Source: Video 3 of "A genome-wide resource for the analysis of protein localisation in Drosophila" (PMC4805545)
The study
The authors build a genome-wide library of large genomic clones in which Drosophila genes carry a GFP tag at the protein's C-terminus, put many into flies as an extra gene copy with much of its own regulatory DNA, and examine where the tagged proteins are found in several tissues and stages.

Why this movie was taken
It tests whether a transcription factor tagged this way can be followed live through embryogenesis. The line is fTRG513, carrying tagged gooseberry-neuro (Gsb-n-GFP); the grey signal is the GFP channel, with no second marker described. A single embryo, at stage 6 at the start, is seen in ventral view in one panel. It was imaged by light-sheet microscopy (SPIM) from several angles, and the views were computationally combined. Fluorescent beads were added to the embedding medium to align the views. One stack every 15 min; the printed clock (hh:mm) runs from 00:00 to 11:15. Scale bar 50 µm.

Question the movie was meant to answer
When and where in the embryo can Gsb-n-GFP be detected, and does its distribution change as the embryo develops?

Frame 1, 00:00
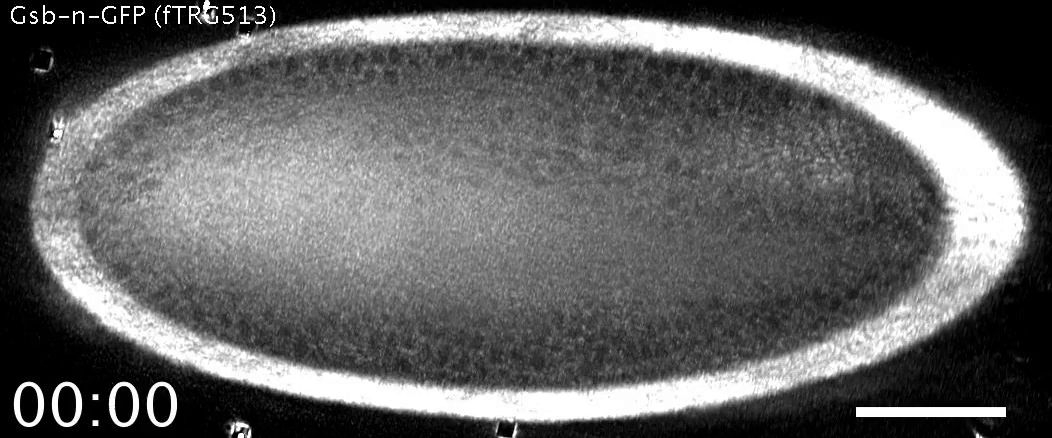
The embryo is at the start of gastrulation, when its single layer of blastoderm cells folds and sorts into germ layers; ventrally, mesoderm moves inside, and the flanking neuroectoderm later gives rise to neuroblasts. Gooseberry-neuro is a Pax-family transcription factor with a paired domain and a homeodomain. In other work, the segment-polarity gene gooseberry activates it, and its protein is first detectable at stage 10, in the descendants of gooseberry-positive neuroblasts (PMC2373891). The tagged extra copy carries much of the gene's own regulatory DNA, so GFP should report where and when the protein accumulates. It lags transcription, because the protein must build up and its GFP must mature. A working fusion should concentrate in nuclei, and the ventral view faces the future nerve cord.

At this point the embryo shows no recognisable Gsb-n-GFP: there are no bright nuclei, segmental stripes or midline-flanking clusters. The outline, about 330 by 135 µm, is much smaller than a whole egg, so the view is probably a plane or thin slab beneath the ventral surface, with cells at its edge and yolk in its centre. The grainy haze is then probably yolk autofluorescence, the dark spots near the edge unlabelled blastoderm nuclei, and the intense rim the obliquely cut vitelline envelope. This fits a gene not yet expressed, though protein below detection cannot be excluded.

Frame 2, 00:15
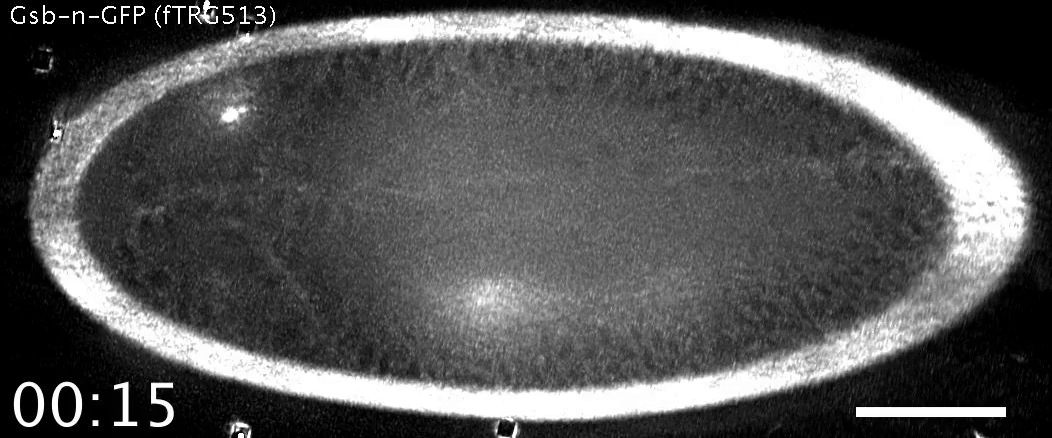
The embryo is probably well into gastrulation, with mesoderm moving inside and the ectoderm closing over it. A faint lengthwise seam now runs near the ventral midline, where the ventral furrow would close. A short oblique line toward one end, probably the head, may be one arm of the cephalic furrow. In other work, apical actomyosin contraction driven by Twist and Snail folds the mesoderm inward within about 15 minutes, so a single sampling interval could span most of it. The broad haze has faded from this end, perhaps because yolk and tissue shifted, although the fusion of views could also alter it.

Gsb-n-GFP is still not recognisable. The new compact bright body near that end and the diffuse patch on the opposite flank are isolated and unpaired, and neither resolves into nuclei. They are more likely autofluorescent yolk or debris than the start of segmental expression. Folding is therefore under way before the tagged protein reaches detectable levels.

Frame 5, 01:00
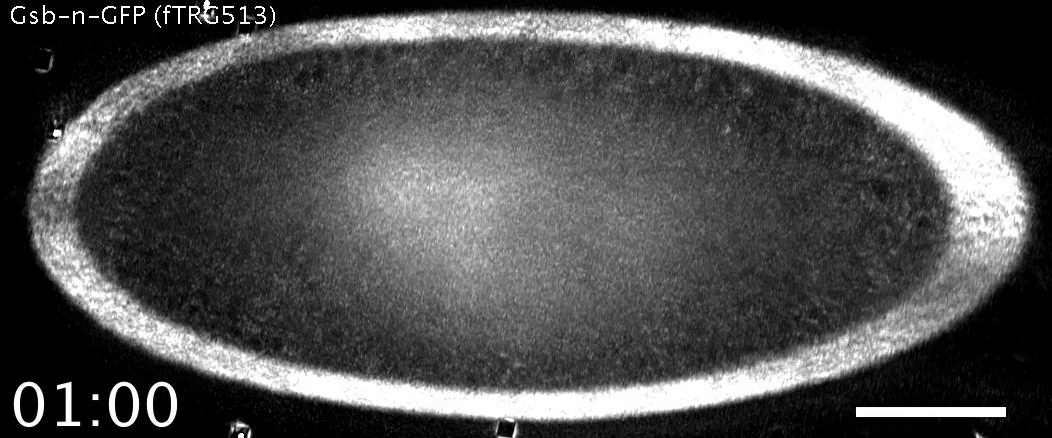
The embryo has probably finished internalising its mesoderm and entered germband extension, when ectodermal cells intercalate and the trunk lengthens around the posterior pole. The unlabelled cells are too faint to follow, so this stage is inferred from timing. At 00:30 a line crossed the embryo transversely about a quarter of the way along the visible outline, which strengthens the cephalic furrow reading and marks that end as the head. Because the section omits both egg tips, this fits the furrow's known position, about one third of egg length. The ventral seam had gone by then, as expected once the ventral furrow closes. Only oblique fragments of the transverse line remain at 00:45, and it is not recognisable now. In other work the cephalic furrow persists for about 90 minutes (PMC12527943), so it has more likely left the section or lost contrast than flattened out.

Gsb-n-GFP remains unrecognisable. The central glow that strengthens from 00:45 is smooth and resolves into no nuclei or stripes, so it is more likely autofluorescent yolk redistributed by tissue movements. The earlier bright body and flank patch did not persist, which argues against expression there.

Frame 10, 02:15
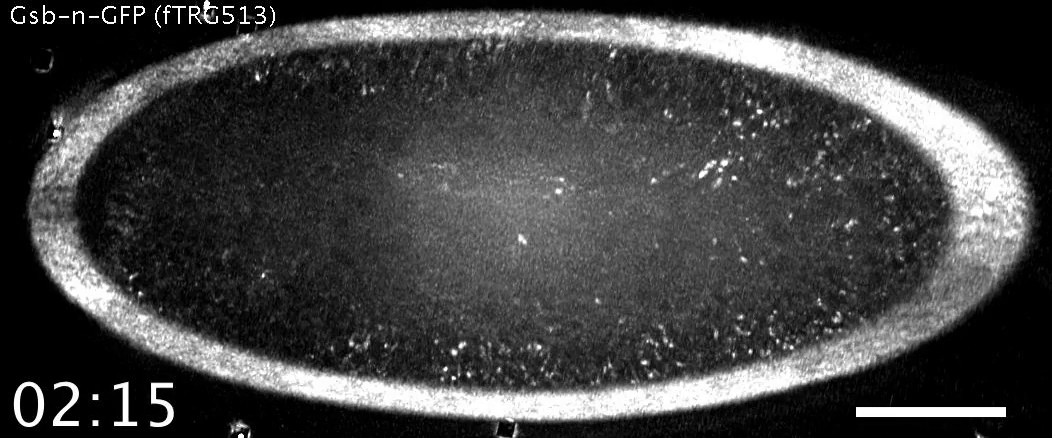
The embryo has probably extended its germband and formed its first neuroblasts (about stage 10), if it is developing at the usual rate near 25 °C. In other work, neuroblasts delaminate from the neuroectoderm in waves from stage 8 to stage 11, and Gsb-n protein first becomes detectable at stage 10 (PMC2373891), but no delamination can be resolved here. The central glow narrows toward the midline and weakens steadily from 01:30, probably as yolk shifts inward or more tissue lies over it. A short-lived bright focus at 01:30, followed by a small dark notch at 01:45, probably reflects folding tissue or yolk rather than expression. The faint lengthwise line at 02:15 may be the ventral midline groove.

Small bright puncta appear from 01:15 to 01:30, mainly toward the tail end, then increase along both flanks and near the midline. Most look smaller than nuclei and form no clear segmental or paired pattern, so they are probably autofluorescent granules, vesicles or cell debris. In a companion Gsb-GFP embryo with a histone marker, similar bodies that accumulate with age are mostly no richer in histone than their surroundings. A few could still be early Gsb-n-GFP cells; persistent, repeated nuclear groups would support that.

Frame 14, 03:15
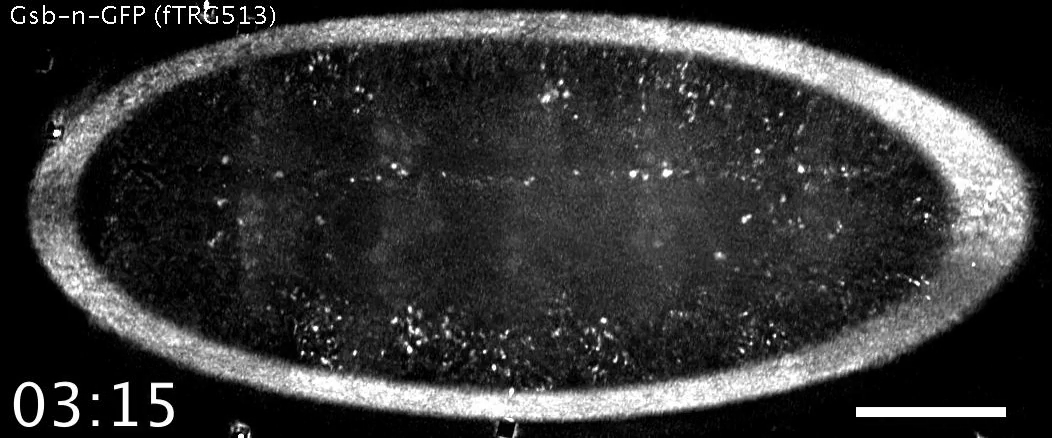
The embryo has probably begun accumulating Gsb-n-GFP in a segmental pattern. Faint transverse bands appear toward the head end at 02:45, with possible traces at 02:30, extend along the trunk at 03:00, and by 03:15 form five stripes, mostly about 45 µm apart, on both sides of the midline. This repeat and persistence suit a target of segment-polarity patterning better than drifting yolk. The stripes are diffuse, without clearly resolved nuclei, so their cell type is unproven; the fading central haze also makes them easier to see.

The ventral midline now shows as a long, thin line of puncta, strengthening the groove interpretation. These puncta shift between time points and are probably vesicles or debris caught there, as are most flank puncta.

At the usual rate near 25 °C the embryo would now be around stage 11, with its germband extended. In other work, Gsb-n at this stage marks neuroblast rows 5 and 6 and a few row 7 neuroblasts or neurons in each segment, and is not expressed in the ventral neuroectoderm while neuroblasts are being specified (PMC2373891). That favours neuroblasts and their progeny over ventral ectoderm here.

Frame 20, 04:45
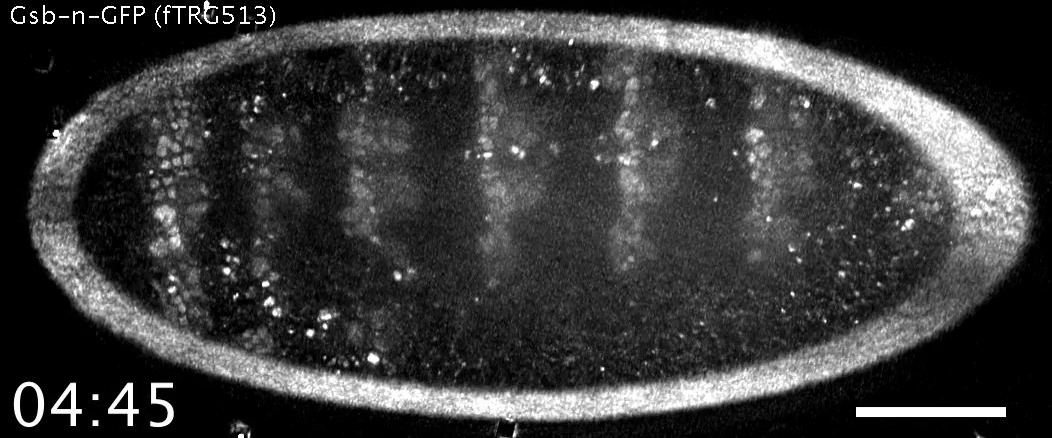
The embryo is now clearly accumulating nuclear Gsb-n-GFP in segmental stripes, which confirms the tentative reading at 03:15. From about 04:15, many labelled cells resolve as discrete rounded nuclei, as expected for a transcription factor. Most stripes combine a narrow row of sharp nuclei with blurrier paired lobes behind it, flanking the midline. The lobes are probably neuroblasts or their progeny. The rows run on to the flanks, where the section grazes the body wall and they may be ectoderm; nearer the midline, where it lies deeper, they could also be neural. Without a depth marker this is a guess.

The trunk is also moving. Every stripe drifts headward, slowly until 04:00 and then faster, and a sixth arrives from the tail end at 04:15 to 04:30. The embryo is therefore probably beginning germband retraction (stage 12), which draws posterior segments around the pole onto the ventral side. The sixth stripe need not be newly switched on. The embryo rolls at the same time: its midline moves about 15 µm toward one flank between 04:00 and 04:45, so the two sides are cut unequally.

The midline line of puncta breaks up. Larger bright bodies near the head-end flank could be dying cells or macrophages, but the frames cannot tell.

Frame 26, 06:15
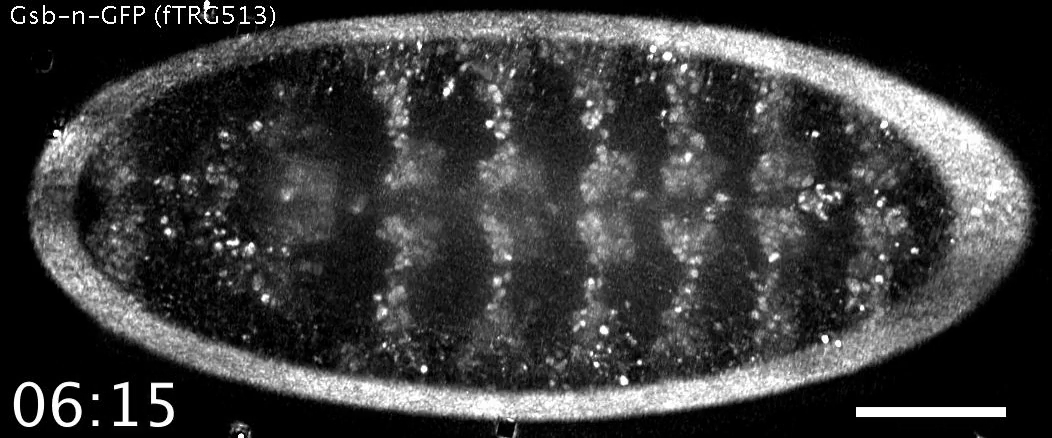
The embryo has carried out most of its germband retraction, confirming the earlier inference. Three more stripes reach the ventral side from the tail by 05:30. Headward movement is fastest until 05:15 and nearly stops after 05:30. Trunk stripes close to about 29 µm apart by 05:30 and end roughly 32 µm apart, down from about 45 µm, so the segments have shortened along the body axis. In other work, cell shape changes and amnioserosa forces drive this. The embryo rolls a little further until about 05:00 and then rolls back, bringing its midline from some 25 µm off centre to within about 5 µm.

Gsb-n-GFP is now distinctly bilateral: from 05:45, paired nuclear lobes flank a weaker midline, with narrow rows of nuclei continuing toward the flanks. The lobes are probably condensing nerve-cord neuroblast progeny. The rows reach well beyond the lobes to the body wall, so at least their outer parts are probably epidermis.

The foremost head stripe splits at the midline and later dims, perhaps as head tissue moves inward. A cluster of bright bodies at the tail-end midline at 06:15 may be macrophages or dying cells.

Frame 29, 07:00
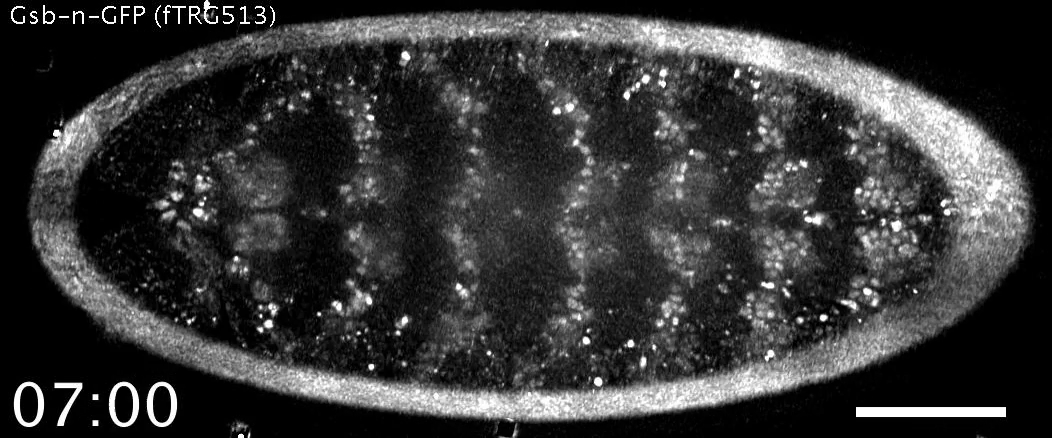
The embryo has probably finished germband retraction and begun reshaping its head (about stage 13 to 14). The head-end Gsb-n-GFP domains move about 12 to 14 µm forward while the tail-end stripes barely shift, so the trunk stripes spread slightly, to about 35 µm apart. This forward stretch suits early head involution. A compact cluster of bright cells ahead of the stripes is distinct only at 07:00, and these cells may not be Gsb-n-positive, so it is weak evidence for gnathal segments converging on the mouth.

The foremost diffuse block, undivided at 06:30, shows a cleft at 06:45 and two distinct lobes by 07:00. It is probably a gnathal neuromere, whose halves are separating or coming into clearer view. Tail-end lobes resolve into many nuclei and brighten slightly, whereas mid-trunk lobes lose roughly a fifth of their signal since 06:15, perhaps because the section cuts a different depth of the nerve cord there rather than because expression fell.

The bright tail cluster disperses and bodies appear along the midline. In other work, macrophages form a single line down the ventral midline by the end of stage 13 (PMC2830251), so migrating macrophages are a reasonable reading, though debris remains possible.

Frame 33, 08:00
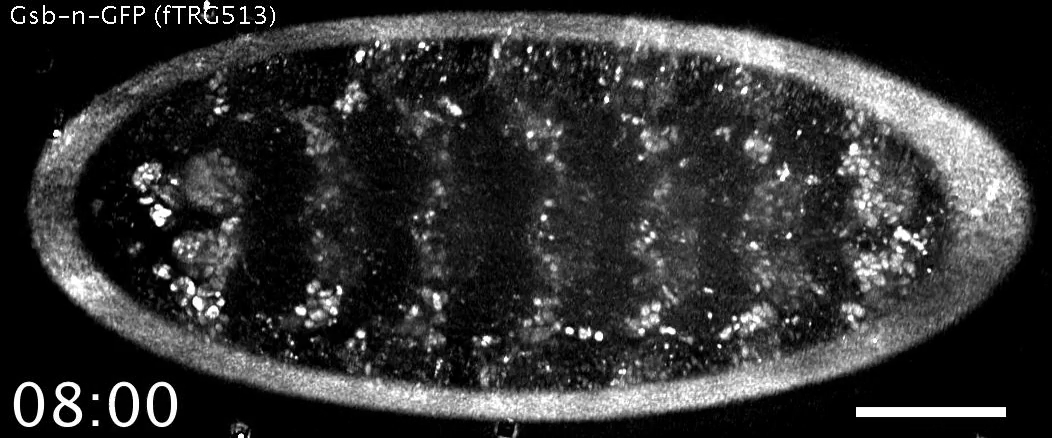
The embryo is probably continuing head involution (about stage 14). Its paired front Gsb-n-GFP lobes advance another 13 to 15 µm, while the trunk stripes move forward progressively less toward the tail, reaching about 36 µm apart. The ventral tissue is therefore stretching lengthwise rather than sliding as one sheet. The lobes resolve into many packed nuclei, strengthening the neuromere reading, and then part more widely at the midline.

In the trunk, narrow rows of nuclei between the flanks break into sparse puncta, and the paired lobes blur and dim. Medial signal falls by 20 to 30% in five trunk segments since 07:00, while the nuclear groups nearer the flanks hold or brighten and the tail-end lobes stay bright. A general fall in Gsb-n is therefore unlikely. Axon tracts, which contain no nuclei, may be filling the middle of the section: in a companion embryo with a membrane marker, cut in a similar ventral plane, they come to occupy the middle of the nerve cord. Deepening of the cord, or loss of Gsb-n from medial cells alone, would look similar without a depth marker.

Bright granular bodies become prominent around the front lobes and at segmental intervals along the flanks. Their clustered inclusions suggest macrophages carrying dead-cell debris, or dying cells, although some lie among labelled nuclei.

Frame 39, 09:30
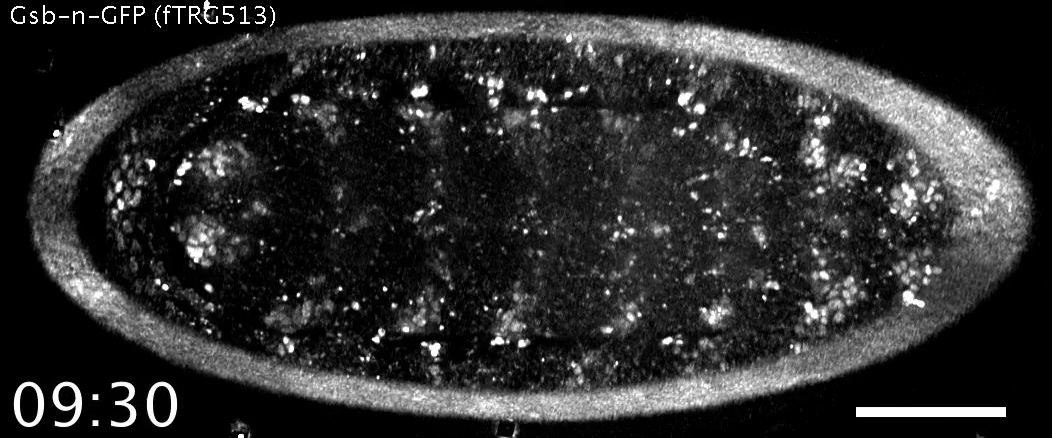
The embryo is probably at stage 14 to 15, and its ventral tissue is now moving differently. The front lobes no longer advance, whereas tail-end Gsb-n-GFP domains shift about 15 µm headward, and trunk spacing falls from about 36 to 32 µm, so the earlier lengthwise stretch reverses. Another pair of nuclear clusters appears behind the tail-end lobes, first at the tail edge around 08:45 and bilateral by 09:30. Tissue drawn around the tail is likelier than new expression, though both are possible; the earlier tail-end lobes were not the last segment.

Medial nuclei in the tail-end lobes thin out, their signal halving from its 08:00 level, and leave clusters farther from the midline, as the trunk did earlier. The loss thus spreads tailward. A dark lengthwise gap now runs along each side of the trunk, roughly 75 µm apart. It resembles the space between nerve cord and body wall in the membrane-marked companion embryo, and most lateral clusters lie just inside it, so they are probably neurons at the cord's edges. Nuclei-free axon tracts could explain the emptier middle as well as declining protein.

At the head tip, many small nuclei appear from 08:45, separated from the front lobes by a dark crescent, perhaps a fold of head involution or the front of the same gap.

Bright bodies now gather along both flanks, near the gap. In other work, macrophages migrate from the midline to the nerve cord's edges at about stage 14 (PMC2830251), which favours that identity.

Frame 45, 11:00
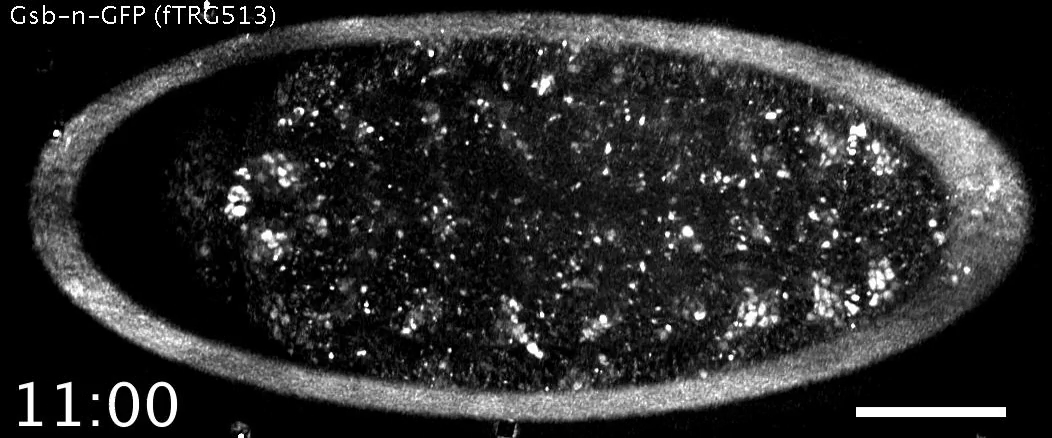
The embryo is probably completing head involution (about stage 15 to 16), and its ventral tissue now shortens from both ends. By 10:30 the tail-end Gsb-n-GFP clusters travel 20 to 25 µm headward, and another pair comes into view behind them, again probably carried around the tail. The front lobes hold nearly still until 10:30, then retreat about 17 µm. Trunk spacing falls from about 32 to 24 or 25 µm. Opposite movements exclude simple drift, and the even tightening of the repeats makes nerve-cord condensation the likeliest cause. In other work the cord condenses from both ends, and segmental landmarks lie about 28 µm apart by late stage 16 (PMC9905486). Shortening or tilting of the whole embryo could add to this.

The head starts to withdraw from the envelope between 10:15 and 10:30, and the space ahead of it keeps growing. Its small nuclei leave the tip, reappear close to the front lobes by 10:45, then blur, consistent with tissue folding inward.

Tail-end clusters and front lobes keep resolvable labelled nuclei while mid-trunk groups remain sparse, so Gsb-n-GFP persists regionally. The bright bodies abandon their flank lines and scatter across the ventral side. In other work macrophages disperse over the embryo by stage 15, after lining the nerve cord (PMC2830251), which strengthens that identity.

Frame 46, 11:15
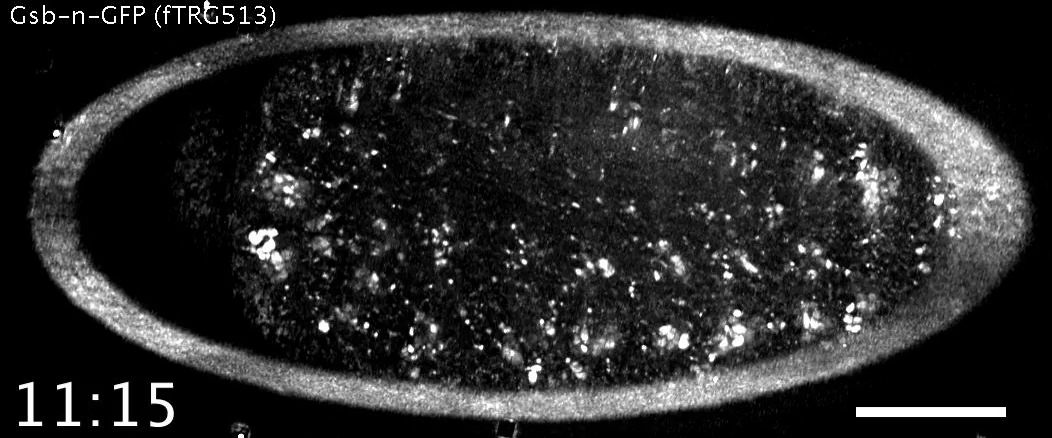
The embryo is probably at stage 15 to 16, and it has rolled slightly about its long axis. The tail-end Gsb-n-GFP clusters shift about 8 µm, and the front lobes roughly 3 to 7 µm, toward the same flank. The ends also keep approaching each other: tail clusters move about another 5 µm headward while the front lobes retreat some 3 µm. Early muscle contractions could begin to turn the embryo at about this age, but one interval cannot show twitching, and movement during multi-view acquisition could also smear or displace signals.

Tail clusters and front lobes still resolve into labelled nuclei, so their apparent rearrangement is more likely rotation than a switch in expression. Small groups near the midline now look more regularly spaced, about 25 µm apart. That matches the shortened segmental repeat, so they are probably one group of nerve-cord neurons per segment, though the elongated bodies among them suit macrophages.

Overall, Gsb-n-GFP emerged around 03:00 in segmental stripes, resolved into paired lobes, and persists in restricted clusters to the end.

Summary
Segment-polarity patterning is known to switch on gooseberry-neuro, so its tagged protein marks repeated groups of nuclei that morphogenesis then carries around the embryo. From 00:00 to about 02:30 the embryo gastrulated and probably extended its germband, without clearly recognisable Gsb-n-GFP. Faint stripes emerged from 02:45 to 03:15, and by 04:15 to 04:45 individual nuclei were labelled. Germband retraction, mostly finished by 05:30, brought posterior stripes onto the ventral side and reduced their spacing from about 45 to 30 µm, while the embryo rolled to one side and back. Between 05:45 and 06:15 paired lobes flanked the midline, probably neuroblast progeny, with narrow rows, probably epidermis at least at their outer ends, reaching the flanks. From 07:00 to 08:00 the head-end domains moved forward during probable head involution, while the medial trunk nuclei thinned and lateral groups stayed. That medial loss later spread tailward. From about 08:45 trunk spacing shrank from 36 to about 25 µm, probably as the nerve cord condensed, and the head withdrew after 10:15. By 11:15 labelled nuclei remained in the front lobes, tail clusters and sparse trunk groups.

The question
The movie answers this partly. Timing and broad pattern are clear: Gsb-n-GFP is unrecognisable at 00:00 and 02:15, tentative from 02:45, and nuclear and segmental from about 04:15. This fits stage 10 as the reported first detection of the protein (PMC2373891). The distribution does change. Continuous stripes with paired medial lobes (06:15) give way to fragmented trunk rows with lateral groups and brighter terminal lobes (08:00), then to restricted clusters (11:15). Some of this change is tissue moving around the tail, rolling or shortening rather than new expression. The view is probably a plane or thin slab below the ventral surface, so cells can also enter or leave it. Cell identity remains inferred, because no neural, epidermal or depth marker is shown. Nor can weak early protein be excluded, or late loss be separated from changes in the nerve cord's depth and structure. Bright granular bodies also complicate late frames.

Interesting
1. Medial trunk signal falls by roughly half between 06:15 and 08:45 while lateral groups hold, and tail-end lobes follow by 09:30. Axon tracts may be pushing nuclei out of the plane's middle, the nerve cord may sink, or medial cells may downregulate Gsb-n. The fading is clear, its cause uncertain. Depth-resolved imaging with neuropil, neural and epidermal markers, plus antibody staining and in situ hybridisation for endogenous Gsb-n, would distinguish these.

2. Granular bodies cluster at the front lobes and segmentally along the flanks near 08:00, line the flanks around 09:30, then scatter. This order matches macrophages, which move from the midline to the nerve cord's edges and then disperse (PMC2830251), but some bodies may be dying cells or Gsb-n-positive nuclei. A macrophage marker, a cell-death reporter and an untagged embryo would test this, including whether their signal is autofluorescence.

3. Front lobes advance until about 08:00, then retreat after 10:30, while tail clusters move headward from about 08:45 and the segmental repeat shortens by about a third. Nerve-cord condensation, which proceeds from both ends (PMC9905486), is the likeliest cause; any coupling to head involution is speculative. Tracking nuclei with membrane and glial markers, in normal and condensation-defective embryos, would test it.

